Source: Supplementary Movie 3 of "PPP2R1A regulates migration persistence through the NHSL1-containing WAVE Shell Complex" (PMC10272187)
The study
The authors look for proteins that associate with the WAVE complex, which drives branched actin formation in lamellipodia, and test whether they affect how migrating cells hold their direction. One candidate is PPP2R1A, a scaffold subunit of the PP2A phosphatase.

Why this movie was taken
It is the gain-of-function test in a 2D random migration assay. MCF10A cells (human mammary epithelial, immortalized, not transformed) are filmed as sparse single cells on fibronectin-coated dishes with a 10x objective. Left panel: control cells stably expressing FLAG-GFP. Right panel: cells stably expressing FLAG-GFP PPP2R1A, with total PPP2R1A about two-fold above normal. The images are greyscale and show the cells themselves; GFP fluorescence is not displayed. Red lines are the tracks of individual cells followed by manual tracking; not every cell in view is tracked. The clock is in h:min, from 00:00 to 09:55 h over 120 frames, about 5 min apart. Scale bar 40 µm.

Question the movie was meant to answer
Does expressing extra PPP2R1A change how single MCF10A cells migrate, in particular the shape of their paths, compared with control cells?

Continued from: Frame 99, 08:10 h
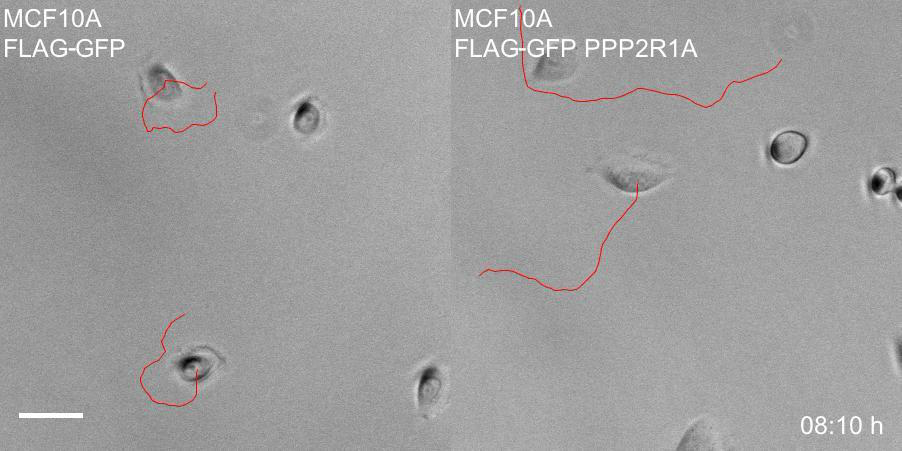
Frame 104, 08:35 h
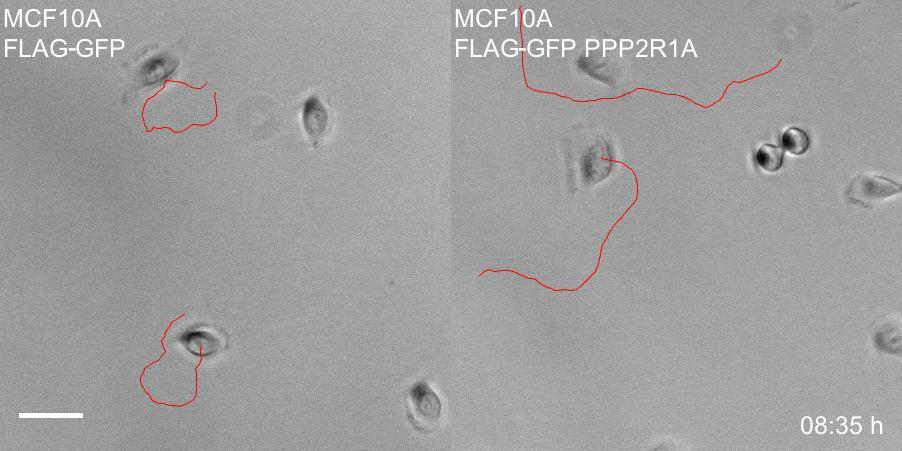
The tracked PPP2R1A cell re-aims its front sharply without slowing. Its crescent thins on the old leading flank at 08:15, protrusion appears on the adjacent flank by 08:20, and a broad, nearly straight lamellipodium is established there by 08:25. The path turns about 80–90° over roughly 28 µm. Rac–WAVE–Arp2/3 activity probably shifted from one end of the old crescent, so extra PPP2R1A does not lock direction. The tracked control, by contrast, holds its heading for about 16 µm with only a narrow rim, making it slower but straighter here, the reverse of the expected contrast.

The round PPP2R1A cell stays a sphere until 08:30 and is two joined spheres at 08:35, confirming division rather than transient retraction. At the field's edge, a daughter from the earlier division begins spreading by 08:25 and now has a broad inward margin and a tapered rear, probably still tethered to its sister out of view. Another PPP2R1A cell moves about 30 µm sideways after its inward run. The other controls reshape but shift only about 5–10 µm.

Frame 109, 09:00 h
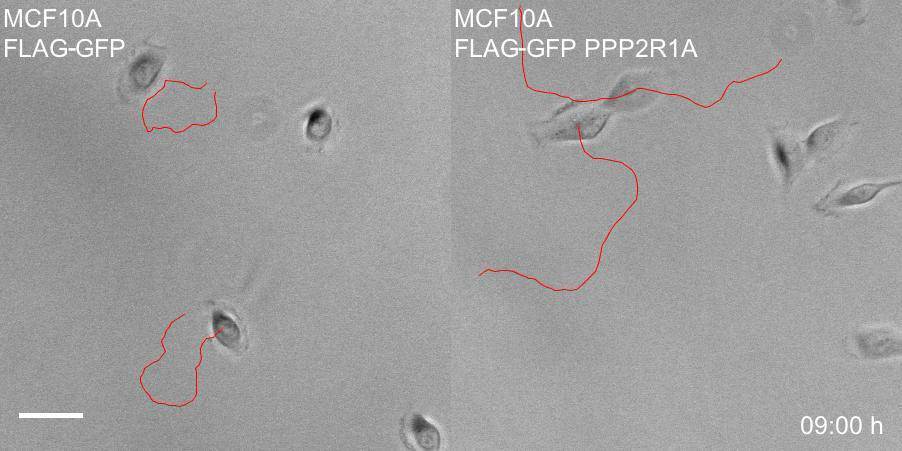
The tracked PPP2R1A cell re-aims again without stopping. Its broad lamellipodium still faces the old heading at 08:40, wraps onto the adjacent flank by 08:45 and occupies that flank by 08:50, turning the path by roughly 80° over about 25 µm. Rac–WAVE–Arp2/3 activity probably slid along one continuous edge rather than starting afresh. By 09:00 the cell touches or overlaps the untracked PPP2R1A cell that had crawled in from the field's upper edge, which has also moved about 25 µm, so its steering may no longer be purely cell-autonomous.

The tracked control bends by perhaps 50–60° behind a narrow rim and gains about 17 µm, so the pair again differs more in speed and front breadth than in straightness. One other control repeatedly reshapes with little displacement, while the lowest drifts about 19 µm.

The new PPP2R1A daughters flatten from 08:45 and extend, still joined by a narrow bridge. The older edge daughter pulls inward, drawing out a long tapered rear, consistent with a persistent tether.

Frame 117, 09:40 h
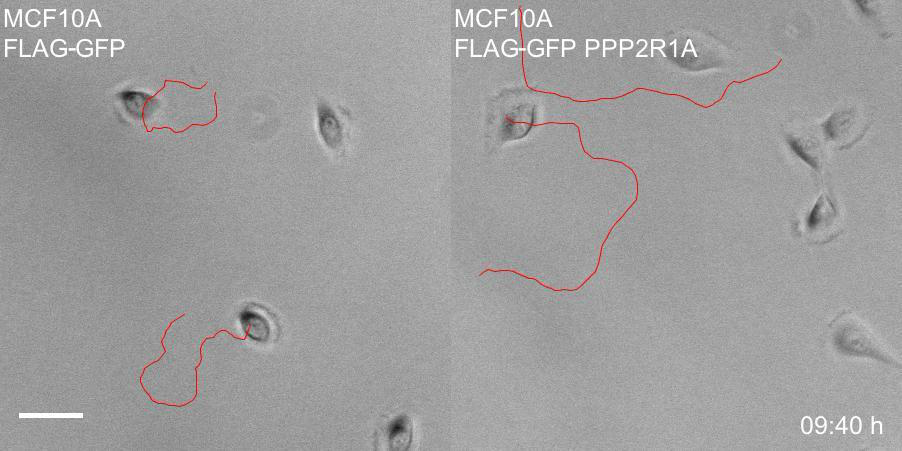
After the encounter, the two PPP2R1A cells separate in opposite directions. They still touch or overlap at 09:05 but are clear by 09:10; the tracked cell then turns away by about 80–90° and runs about 45 µm almost straight, while its partner, which was already heading the other way, carries on with a bend for about 47 µm. The tracked cell's response resembles contact inhibition of locomotion, in which contact lowers Rac activity locally, but this cell had re-aimed just as sharply without contact, so chance is possible. Once free, it rebuilds a broad lamellipodium on its leading side, consistent with sustained Rac–WAVE feedback after re-aiming.

The tracked control now opens a genuine crescent lamella, from 09:15 onward, yet its kinked path gains only about 17 µm. A visible front therefore does not ensure a straight run, and this pair differs in both speed and straightness.

The PPP2R1A edge daughter loses its tapered rear by 09:10, probably at bridge release. It meets a neighbouring daughter by 09:25, then protrudes away, leaving a thin connection that is probably adhesive rather than midbody.

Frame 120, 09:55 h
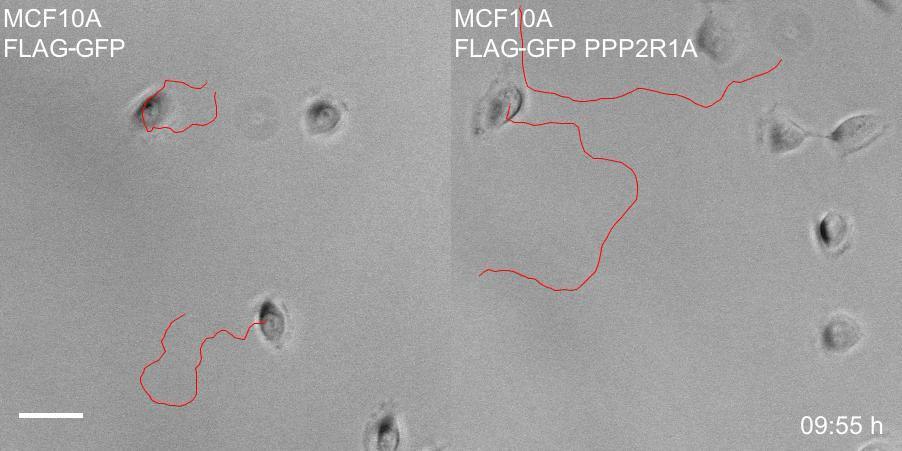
The tracked PPP2R1A cell ends its long run in another re-aiming. Its broad lamella gives way to a body stretched obliquely, with thin margins toward both ends, and the track kinks about 90° for only some 10 µm. Two edges are probably competing for Rac–WAVE activity. The tracked control gains about 10 µm, still kinked, as its crescent narrows.

One PPP2R1A daughter loses its thin connection by 09:45 and becomes compact, supporting an adhesive contact. The other two pull apart, drawing out a strand, probably their midbody bridge. The lowest PPP2R1A cell retracts its tail by 09:50 and rounds.

Over their full paths, the PPP2R1A cells end about 165 and 110 µm from their starts, with net-to-path ratios near 0.75 and 0.4. The controls end about 8 and 50 µm away, near 0.07 and 0.3. PPP2R1A paths are thus straighter but also faster, consistent with stronger front memory that still permits turning. Four tracks, affected by division and contact and leaving out two sharp PPP2R1A turns at the field's edge, cannot prove it.

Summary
Single MCF10A cells crawl by building a lamellipodium, where Rac and WAVE activate Arp2/3 to polymerize branched actin. In other work, feedback from that actin sustains the existing front, and raising the lamellipodial Arp2/3 subunit ARPC1B makes MCF10A cells more persistent (PMC6796858). Here fronts were held, moved or lost. One PPP2R1A cell repeatedly rebuilt a broad crescent on roughly the same flank until about 03:30, turned 90°, ran to the field's edge by 04:10 and there turned again. Over the same period a control cell's edge shifted from flank to flank, and it nearly closed a loop before dividing at 04:35. A PPP2R1A daughter from the 01:30 division made a near U-turn at the field's edge by 04:45. From about 05:00 it was tracked, keeping a wide front that it re-aimed several times, including after meeting another cell around 09:00. A control daughter curled and kinked behind a usually narrow rim. Division interrupted migration in both conditions (PPP2R1A at 01:30, 02:30, 08:10 and 08:35; control by 02:40 and at 04:35). Cells rounded, cleaved and respread, and sister pairs stayed linked for about one and a half to two hours before moving independently.

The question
Partly. The tracked PPP2R1A cells follow longer, more open paths. Their net-to-path ratios are near 0.75 and 0.4, against about 0.07 and 0.3 in controls. Headings one hour apart also agree better: mean cosine about 0.67 and 0.54, against about 0.23 in both controls. The 02:30–04:10 frames show this best: a long run beside a nearly closed loop. The 09:55 frame shows all four paths, but the second PPP2R1A cell also winds, and two of the sharpest PPP2R1A turns fall outside the tracks, so extra PPP2R1A permits turning. PPP2R1A cells were also faster, about 50–55 against 30–36 µm/h, so the longer distances partly reflect speed. GFP control cells in the study's Movie 11 travel at roughly 55–60 µm/h, so the speed gap may be chance. Four tracks, shaped by division and contact, agree with increased persistence but cannot establish it. That needs direction autocorrelation across many cells.

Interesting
First, a PPP2R1A cell regained its old front after its lamellipodium shrank (02:05–02:20, 03:05–03:20). Polarity memory may outlast protrusion, through residual Rac–WAVE signalling or a retained rear. The regrowth is clear, the cause a guess. Rac and myosin reporters, with brief Arp2/3 inhibition and washout, would test it.

Second, the later PPP2R1A cell often turned by sliding a broad edge onto the next flank (04:05–04:45, 06:35–07:05, 08:40–08:50), whereas the tracked controls here usually had narrower rims. A broad WAVE-active edge might make turns smoother. The breadth difference need not come from PPP2R1A, because GFP controls in Movie 11 also carry broad crescents. Scoring front width and turning mode in many cells of both lines, with WAVE imaged and a WAVE-binding-deficient PPP2R1A, would separate the two.

Third, sister cells of both conditions crawled apart while linked, so late abscission may bias early paths. In fibroblasts whose midbody has dissolved, traction from migrating daughters can itself break the bridge (PMC5823655). The links are visible here, but their midbody identity is only probable. Midbody and tubulin markers, with laser cutting, would test whether release frees each cell's direction.

